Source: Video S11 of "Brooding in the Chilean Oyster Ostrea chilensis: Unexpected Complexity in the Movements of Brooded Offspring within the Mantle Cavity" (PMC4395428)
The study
The authors insert a 2.5 mm endoscope through a hole cut in the shell of living adult oysters and film the pallial (mantle) cavity. They compare brooding and non-brooding animals, and females carrying early embryos or later veliger larvae, to learn how offspring and food are transported on the gills, in the dorsal and ventral food grooves and around the labial palps.

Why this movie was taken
It records early, non-swimming embryos (without shells or very early shelled; mean size in the study about 275 µm) inside a brooding female. Oysters were kept in seawater at 17-18 °C with the microalga Isochrysis galbana as food. Illumination is white xenon light, with no fluorescent marker; red plastic particles were added in some filming, but their use here is not stated. Single circular endoscope view; on-screen text marks the anterior and posterior sides in at least part of the clip. The palps lie anteriorly. The exact endoscope position, scale, frame interval and playback speed are not given.

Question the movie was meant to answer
In which directions and along which paths do embryos move within the mother's cavity, and does this vary between embryos or over time?

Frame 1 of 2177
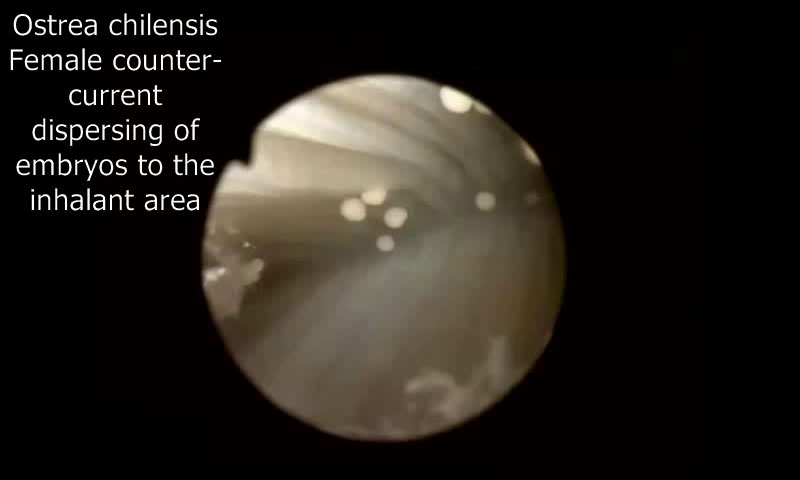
A brooding female oyster is holding early embryos in her pallial cavity, the water-filled space between the mantle lobes that houses the gills and, anteriorly, the labial palps. In bivalves generally, lateral cilia on the gill filaments draw water in through the inhalant area, while frontal cilia carry captured particles to the dorsal and ventral food grooves and on toward the palps and mouth. In a brooder the same ciliated surfaces also meet her offspring. These embryos cannot yet swim, so any travel must come from maternal cilia, water flow or movements of her tissues. The title states the authors' interpretation: the female disperses embryos toward the inhalant area, against the incoming current. The movie tests which paths they take and whether all follow the same one.

At this moment several pale, rounded embryos lie separately, four loosely grouped and others farther along, in the space between smooth maternal folds. Their spacing suggests that they are not bound into a compact mass here. The faintly streaked broad surface beneath them is probably gill, and the ragged whitish material may be mucus or tissue fragments. Differences in embryo size probably reflect distance from the endoscope. A single frame cannot show whether the embryos are drifting, carried on cilia or resting.

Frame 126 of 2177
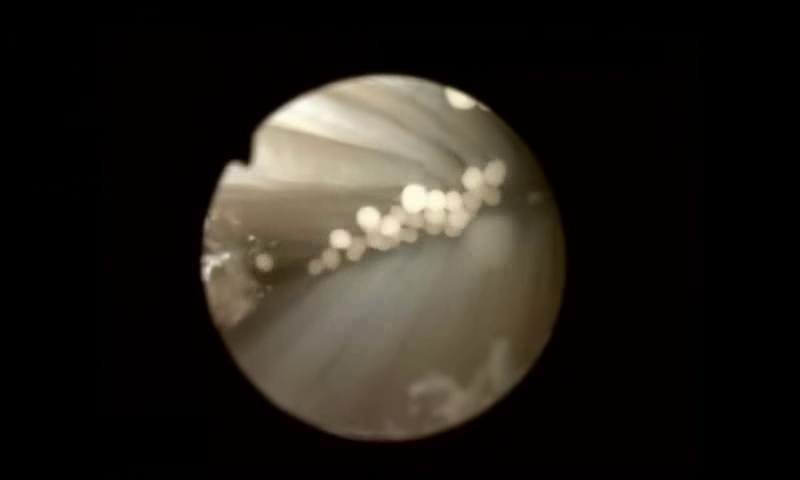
The female is moving her embryos as a procession along the crease between the smooth fold and the broad, probably gill, surface. The few scattered embryos have given way to a crowded train of more than twenty. They enter past the ragged whitish tissue and advance toward the far end of the crease, with the densest group moving steadily along it. The supply then thins, leaving a gap and one straggler behind the train, so delivery comes in batches.

The surrounding folds stay nearly still, so maternal cilia lining the crease, or a local current confined to it, probably drive the embryos rather than tissue squeezing. Neighbours change spacing as they travel, which argues against a rigid mass, although mucus could loosely link them. A few blurred bodies appear briefly over the broad surface, away from the train; they may be embryos suspended in the water. Without a visible flow tracer, movement against the inhalant current remains unconfirmed here.

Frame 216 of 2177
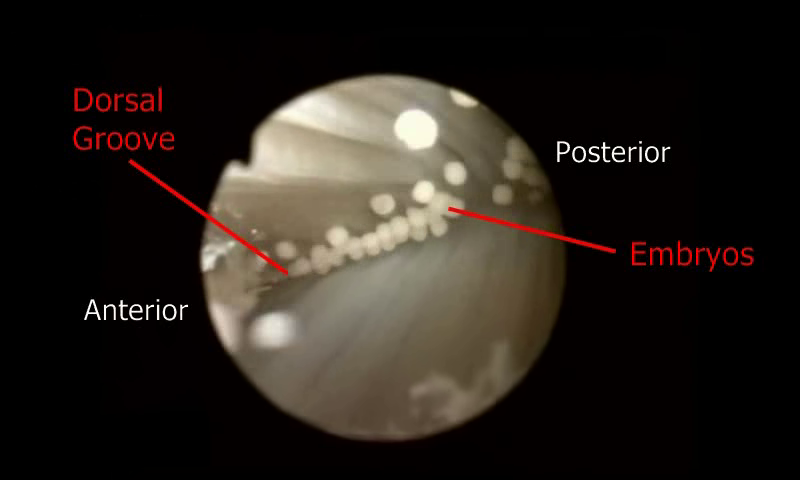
The female is moving her embryos in opposite directions in two neighbouring layers. The new labels name the crease as her dorsal groove and place the ragged tissue at the anterior end, so the procession I followed earlier was travelling posteriorly, away from the palps. Above the groove that traffic continues: spaced embryos over its upper edge appear at steadily more posterior positions. One large, bright embryo, probably nearer the lens and in faster water, crosses the same way and lifts off over the folds.

Inside the groove, a deeper row barely moves at first, then closes into a nearly single file that creeps anteriorly, toward the palps, by about one embryo width every twenty frames. In feeding bivalves, cilia in this groove carry food anteriorly; the same cilia probably propel these non-swimming embryos, with crowding limiting how many fit. The opposite motion so close above suggests a separate water current there. A gap opens between this file and another group posterior to it, so the groove's supply remains uneven.

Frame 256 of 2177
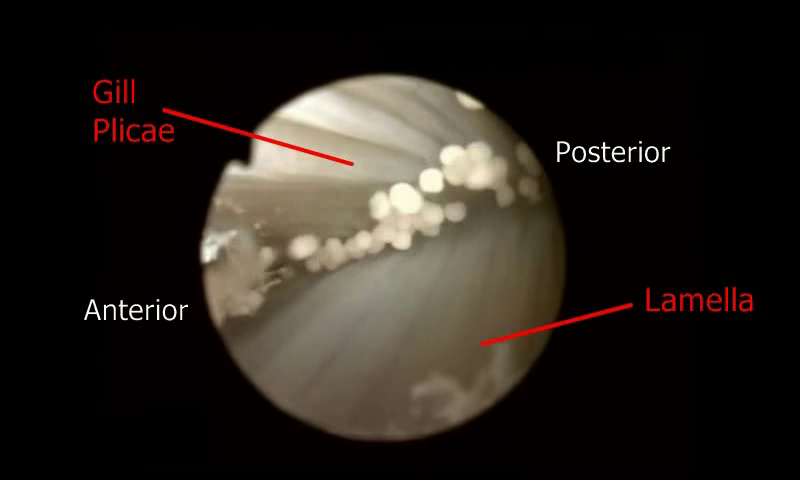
The female's dorsal groove is now carrying embryos in two tiers that move in opposite directions: a packed row deep in the groove, and a brighter, nearer row along the edge of the gill plicae. The upper row begins as scattered embryos and is soon filled by a fresh stream from the palp end. It becomes almost continuous, then its anterior end clears as embryos shift posteriorly and bunch into clumps. Deep in the groove, the posterior gap fills the opposite way: embryos from the group behind it advance anteriorly by about five embryo widths and join the file. The front of the file hardly moves, so the groove is probably near capacity there.

The labels show that the groove is bordered by gill on both sides, so the smooth folds I described earlier are plicae, and the broad surface is a lamella. Both stay nearly still while the embryos rearrange, which again favours groove cilia below and water flow above over tissue squeezing. The changing spacing of the upper embryos argues against a rigid mucus cord, although loose binding remains possible.

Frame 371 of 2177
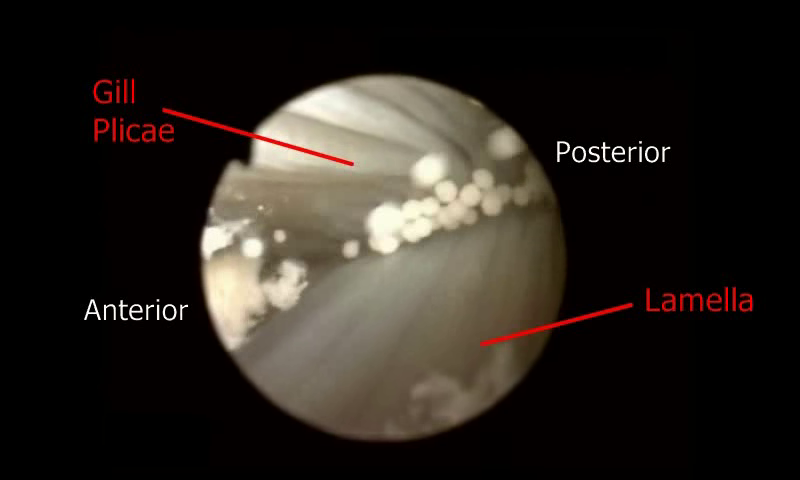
The groove first passes embryos anteriorly, then its front backs away from the palp end. The file stretches forward and briefly forms two rows beside the ragged anterior tissue. It then stalls, and its front retreats posteriorly by about three embryo widths, leaving a gap and one isolated embryo ahead of a crowded group. The groove may therefore have emptied partly by being pushed back, not only by clearance toward the palps.

Outside the groove, embryos move posteriorly in bursts. One over the lamella shifts posteriorly, pauses for about forty frames and then moves on, while two over the plicae barely move until a later burst sweeps through. This supports a second, intermittent route opposite to the groove, probably driven by water because the gill stays still.

The anterior material withdraws, then swells back toward the groove as the front of the file retreats. Its fluffy outline suggests mucus-bound material more than a smooth palp edge. Its return and the file's retreat may share one cause, such as an outward push of water from the palp end, but no contact is resolved.

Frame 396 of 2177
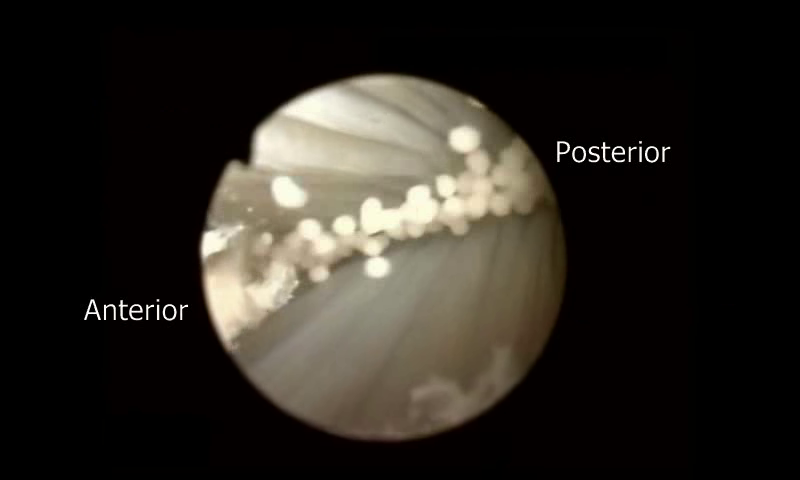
The female refills the emptied groove in a fast surge, probably from the palp end. Just beforehand, elongated embryos appear beside the ragged anterior tissue and then farther posterior above the groove. The whole line then smears lengthwise, and embryos fill the gap from the ragged tissue to the posterior group. The smears alone do not show direction, but the embryos beside them move posteriorly, so I read this as returning embryos dropping onto the groove more than as a new batch travelling toward the palps.

The gill stays nearly still throughout, which favours a burst of water over tissue squeezing. A large, bright embryo next appears beside the ragged tissue and shifts posteriorly over the plicae, opposite to the groove's usual traffic.

The last moments look identical because the picture is briefly repeated, as it is about every sixty frames. These repeats are far too short to explain the pauses I described earlier, so those were probably real lulls in flow.

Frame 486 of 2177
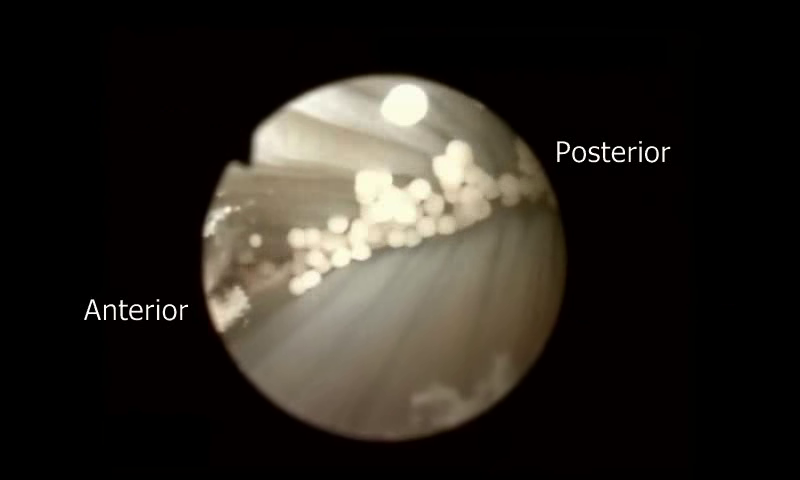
The female's returning embryos now pile up over her dorsal groove. The tapering train thickens in its middle into a mound several embryos deep, with clumps rising over the plicae, because embryos in its outer layers shift posteriorly from the palp end and slow when they meet the crowd. The deepest row meanwhile barely advances, and the stretch beside the ragged anterior tissue thins as that tissue draws back. The mound is therefore built from above by return, not just by a backlog in the groove. Neighbours still rearrange, so it is not a rigid mass, though mucus may bind some clumps.

Outside the groove, one embryo follows a steady path posteriorly and away from the groove across the plicae, becoming smaller and dimmer as it probably recedes from the endoscope. Two large, blurred bodies, probably embryos close to the lens, sweep posteriorly much faster. Because embryos cannot swim and the gill is nearly still, a water current probably carries them, fastest well above the gill. Release from the palps is not visible.

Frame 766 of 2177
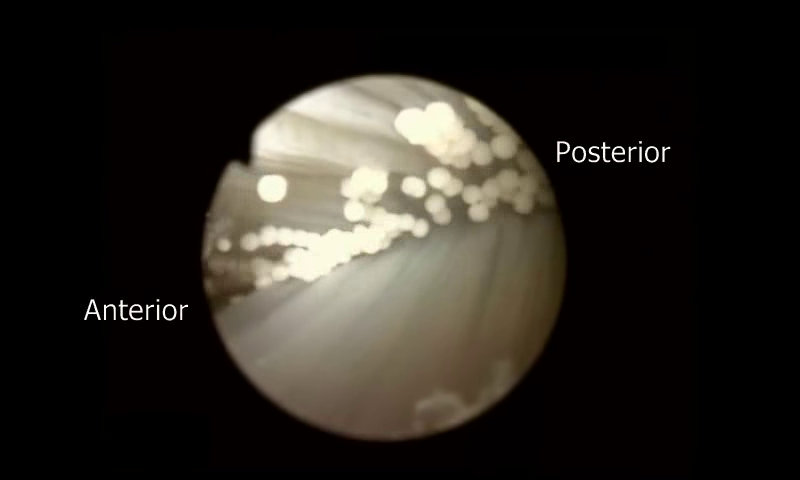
The female first adds returning embryos to the mound, then lets her groove clear it. At first the outer embryos drift posteriorly while the posterior part of the groove row creeps anteriorly beneath them. Midway, between about frames 550 and 625, a burst of embryos enters at the palp end and shifts posteriorly on both sides of the train; several cross the lamella margin and are soon gone. This strengthens the case for return, although release from the palps is unseen.

Once the burst ends, almost the whole crowd creeps anteriorly. The mound spreads lengthwise, the leading embryos sort into a dense row in the groove with a single file diverging above it, and the posterior train loosens into clumps with gaps. The groove's pull may reach embryos stacked above it through contact or mucus once the opposing current slackens. The gill stays nearly still, still favouring cilia or local flow.

Late in the interval, one embryo leaves the posterior group and travels anteriorly over the plicae to the middle cluster, so not all traffic above the groove is posterior. A clump over the posterior plicae stays apart and hardly moves.

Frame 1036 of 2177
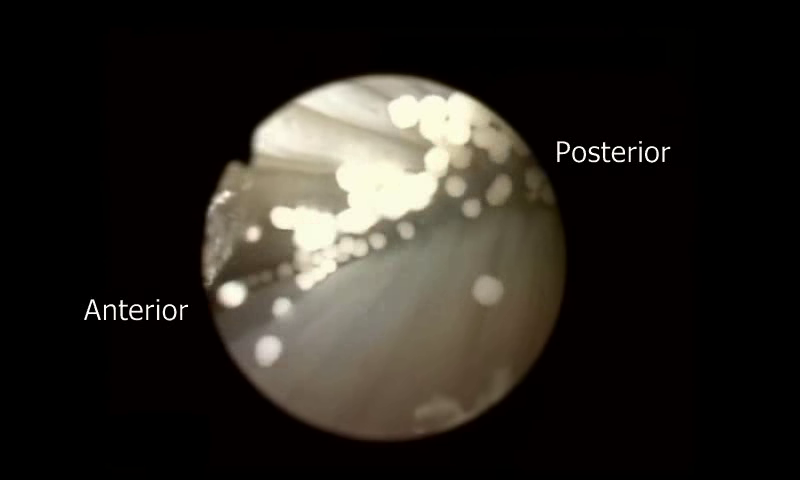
The female now runs her two routes plainly side by side. Within the dorsal groove, the packed row thins to a spaced single file that advances steadily toward the palps, by about one embryo width every seven or eight frames. Over the plicae, embryos travel the other way. Bright ones appear at the groove's anterior end and join the middle cluster, while others leave the cluster's posterior side and cross to the posterior clump. Later a stream from the palp end builds a thick oblique band reaching posteriorly over the plicae. The clump is therefore fed by return and is not simply joining the groove, though embryos may change routes where the band meets it. Large, blurred bodies, probably embryos near the lens, sweep posteriorly much faster. Groove cilia below a separate water current fit this best, with mucus perhaps holding the clumps together.

Over the lamella, one embryo slips slowly off the groove's anterior edge and stalls, while another drifts posteriorly right across the surface, covering about a dozen embryo widths. The ragged anterior tissue also comes farther into view, but release from the palps is not resolved.

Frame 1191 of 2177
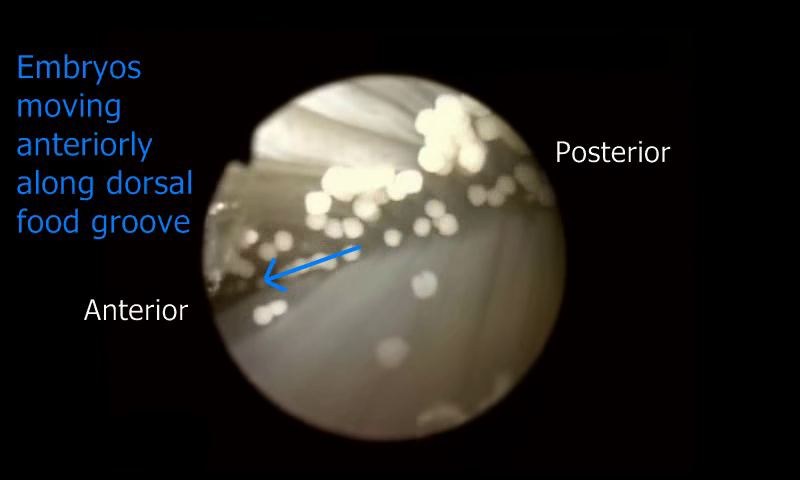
The female's dorsal groove keeps passing embryos toward the palps, and the authors' arrow now names that anterior direction. The spaced groove file advances at much the same pace as before, most clearly in its posterior half. Above it, the oblique band breaks up in the opposite direction: its anterior end pulls away posteriorly first, leaving a middle cluster and a compact posterior clump over the plicae. A new, spaced line of embryos then appears near the palp end and shifts posteriorly toward the cluster. The gill stays nearly still, so cilia in the groove and water above it fit best, and mucus probably holds the clumps together. The posterior clump gathers embryos, then stands apart again.

Over the lamella, one embryo shifts posteriorly and then disappears from view; another appears later, moves the same way and slows. A third reaches the middle of the lamella early and then barely moves. This strengthens the case for posterior drift outside the groove, probably in water, but shows that it is not uniform. A small group just off the groove's anterior edge slips slowly anteriorly, perhaps where the groove's pull is weak.

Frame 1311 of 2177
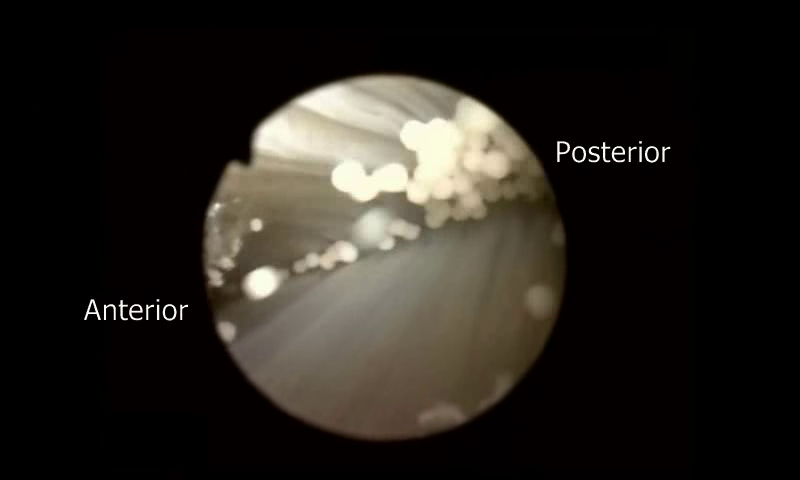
The female sends several bursts of embryos back from the palp end, and they build a large mass over the posterior plicae. Bright, sometimes smeared embryos appear beside the groove's anterior end, then at more posterior positions, and merge the middle cluster and posterior clump into a thick band; their separation in my last note was only temporary. The band's anterior part is then quickly drawn posteriorly into the mass, leaving a small remnant. Crowding or mucus may hold the mass together. Because the plicae and lamella barely move, pulses of water probably drive this return.

Below, the groove keeps a sparse file that still moves anteriorly where it can be followed, so the bursts do not reverse it. Its thinness probably reflects slow entry from the mass above.

Over the lamella, two embryos stay almost still at first, then both drift posteriorly, so the current there is intermittent. The group off the groove's anterior edge instead slips slowly anteriorly to the edge of view, so not every embryo outside the groove takes the return route.

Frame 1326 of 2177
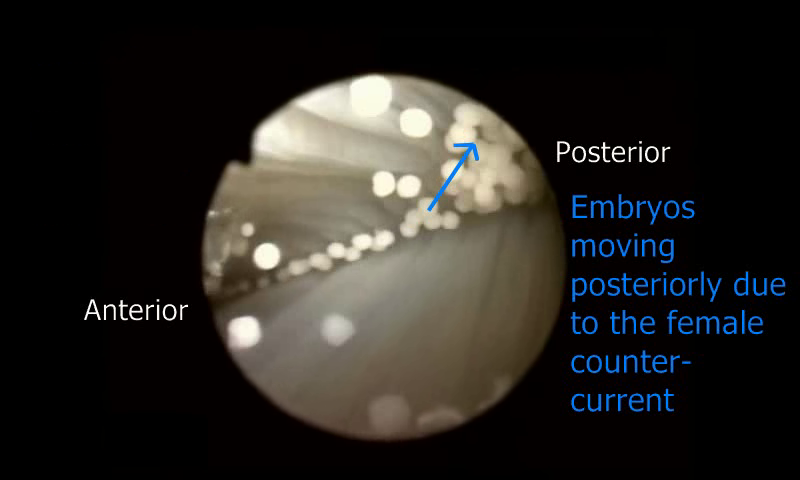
The female keeps moving embryos posteriorly across her gill while the groove carries a separate file the other way. The authors' label attributes the return to the female's counter-current. Large embryos, probably near the endoscope in open water, shift posteriorly and away from the groove over the plicae; the loosened posterior mass recedes the same way. Over the lamella, successive positions also fit posterior drift. Because these embryos cannot swim and the gill stays still, water flow best explains their shared direction, although no tracer shows it.

The movement is fast at first, then slows in several places. This may mean pulsed flow, but a briefly repeated picture followed by a catch-up step exaggerates the change. Meanwhile, a pair over the plicae barely moves and the groove file advances anteriorly by about one embryo width, so the return current does not drag everything; groove cilia, mucus or slow water near the surface may hold or carry these embryos.

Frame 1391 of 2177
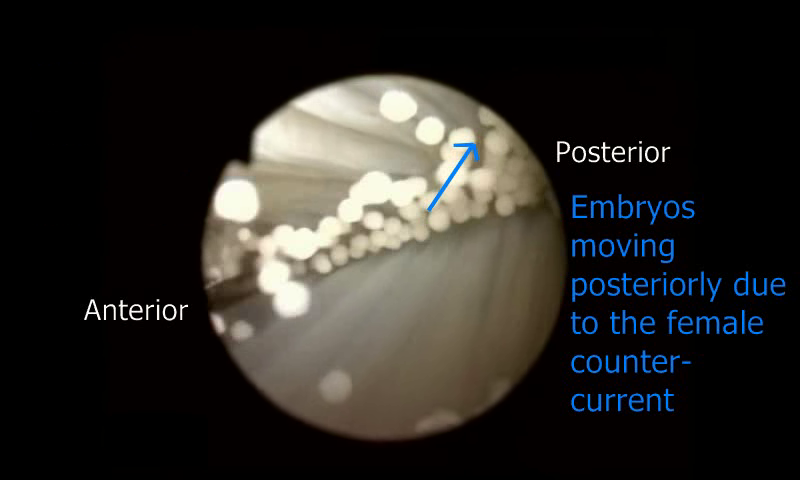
The female sends another fresh stream of embryos back from the palp end while her dorsal groove stays packed. Pale bodies gather by the ragged anterior tissue, then large, bright embryos appear there above the groove and rapidly lengthen into a clumped band reaching posteriorly over the plicae. This repeats the anterior-to-posterior order of the earlier bursts, although release by the palps themselves is not visible. The near-still gill favours a water current, in bursts, with mucus probably joining the clumps.

Before this, the groove file closed its gaps and thickened as it advanced toward the palps, by about one embryo width every seven or eight frames, while the posterior mass loosened behind it. That mass probably fed the groove as well as the return flow.

Over the lamella, two embryos shift anteriorly, one by about three embryo widths, and then almost stop, while two over the plicae creep posteriorly. The posterior drift I described over the lamella is therefore not steady; the counter-current is probably local and intermittent.

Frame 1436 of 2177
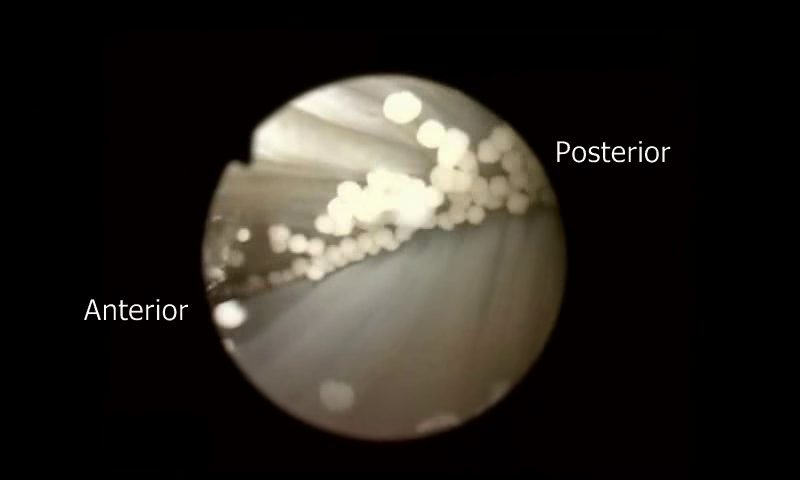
The female keeps her two routes running side by side: a counter-current returns loose embryos from the palp end, while the dorsal groove below it holds its narrow file. Large, blurred embryos, probably in open water near the endoscope, appear near the groove's anterior end and over the plicae, then at more posterior positions. Embryos crossing the lamella do the same, and several soon leave view. Flow is therefore posterior on both sides of the groove during this burst, whereas the anterior shift I saw over the lamella belonged to the lull before it.

Two embryos over the plicae and one over the lamella barely move as others pass, so the current spares some, perhaps because mucus or slow water near a surface holds them.

The clumped band gains embryos at its anterior end, then that end moves posteriorly and bunches mid-groove, exposing a short second file beside the groove. Some returning embryos may thus rejoin the groove and recirculate, but no transfer is visible.

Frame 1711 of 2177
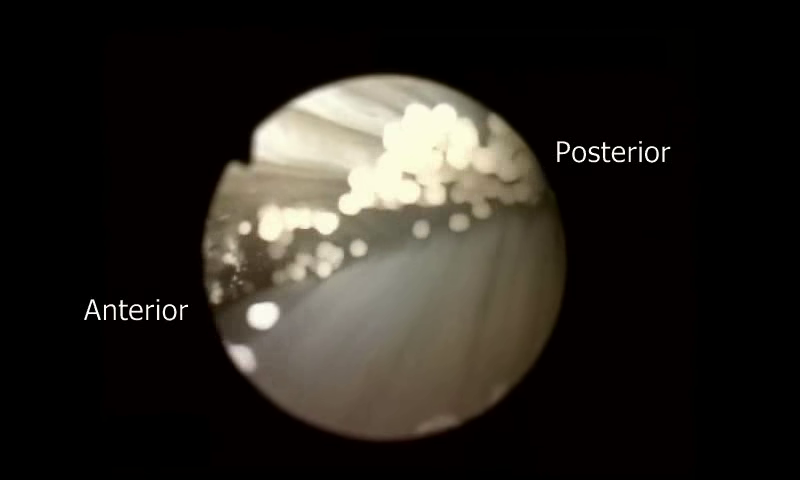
The female keeps returning embryos from the palp end, and they accumulate over the plicae faster than her dorsal groove takes them in. Pulse after pulse appears at the anterior end: large embryos sweep posteriorly beside the groove, and others cross the lamella and leave view. A second file beside the groove forms at the palp end, creeps posteriorly and merges into the middle cluster, later shortening, so it is part of the return and not a second way to the palps.

The groove file still moves anteriorly, faster in its posterior half than near the palp end. It breaks first in that posterior half, leaving isolated embryos there and a small group anteriorly. Because the posterior mass remains large, embryos are not running out; they are probably held by mucus, crowding or opposing flow instead of entering the groove.

Over the lamella, one embryo moves slowly posteriorly and away from the groove until it leaves view, while later ones cross much faster, so the current comes in pulses there too. Two are near the palp end now, and one at the far edge barely moves. Release from the palps is unseen.

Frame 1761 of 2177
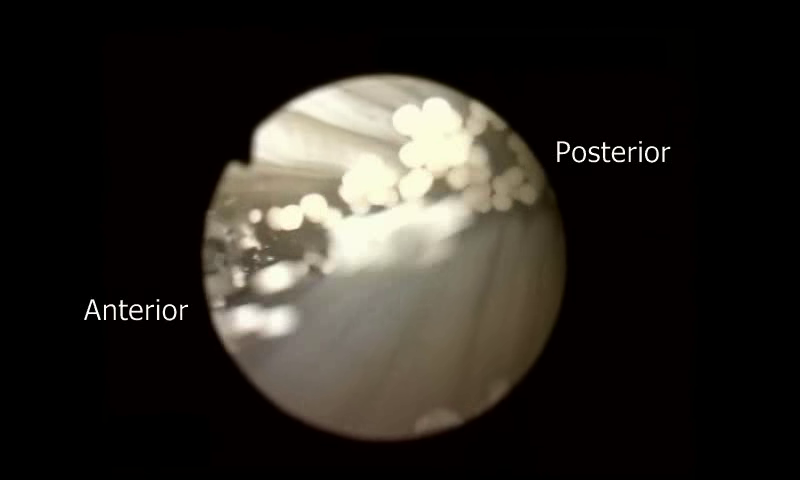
The female's two opposing routes can now be followed clearly: her dorsal groove draws embryos anteriorly one by one while the counter-current sweeps others back. The two isolated embryos in the groove advance steadily toward the palps, by about one embryo width every six or seven frames, and others entering behind them from the lower edge of the posterior mass form a spaced file. So the mass does feed the groove, and my last note overstated how firmly its embryos were held. The even spacing suggests that cilia pick off embryos singly as crowding or mucus loosens.

Meanwhile, an embryo near the palp end passes posteriorly beside the groove, apparently about three times faster than the file at first and then faster still, though nearness to the lens exaggerates this. A second takes a parallel path over the lamella and dims, probably receding.

Finally, a brief burst of large, smeared embryos appears from the anterior end along the groove's edge, masking much of the file. This fits another pulse of returning embryos, possibly bound by mucus; their release remains unseen.

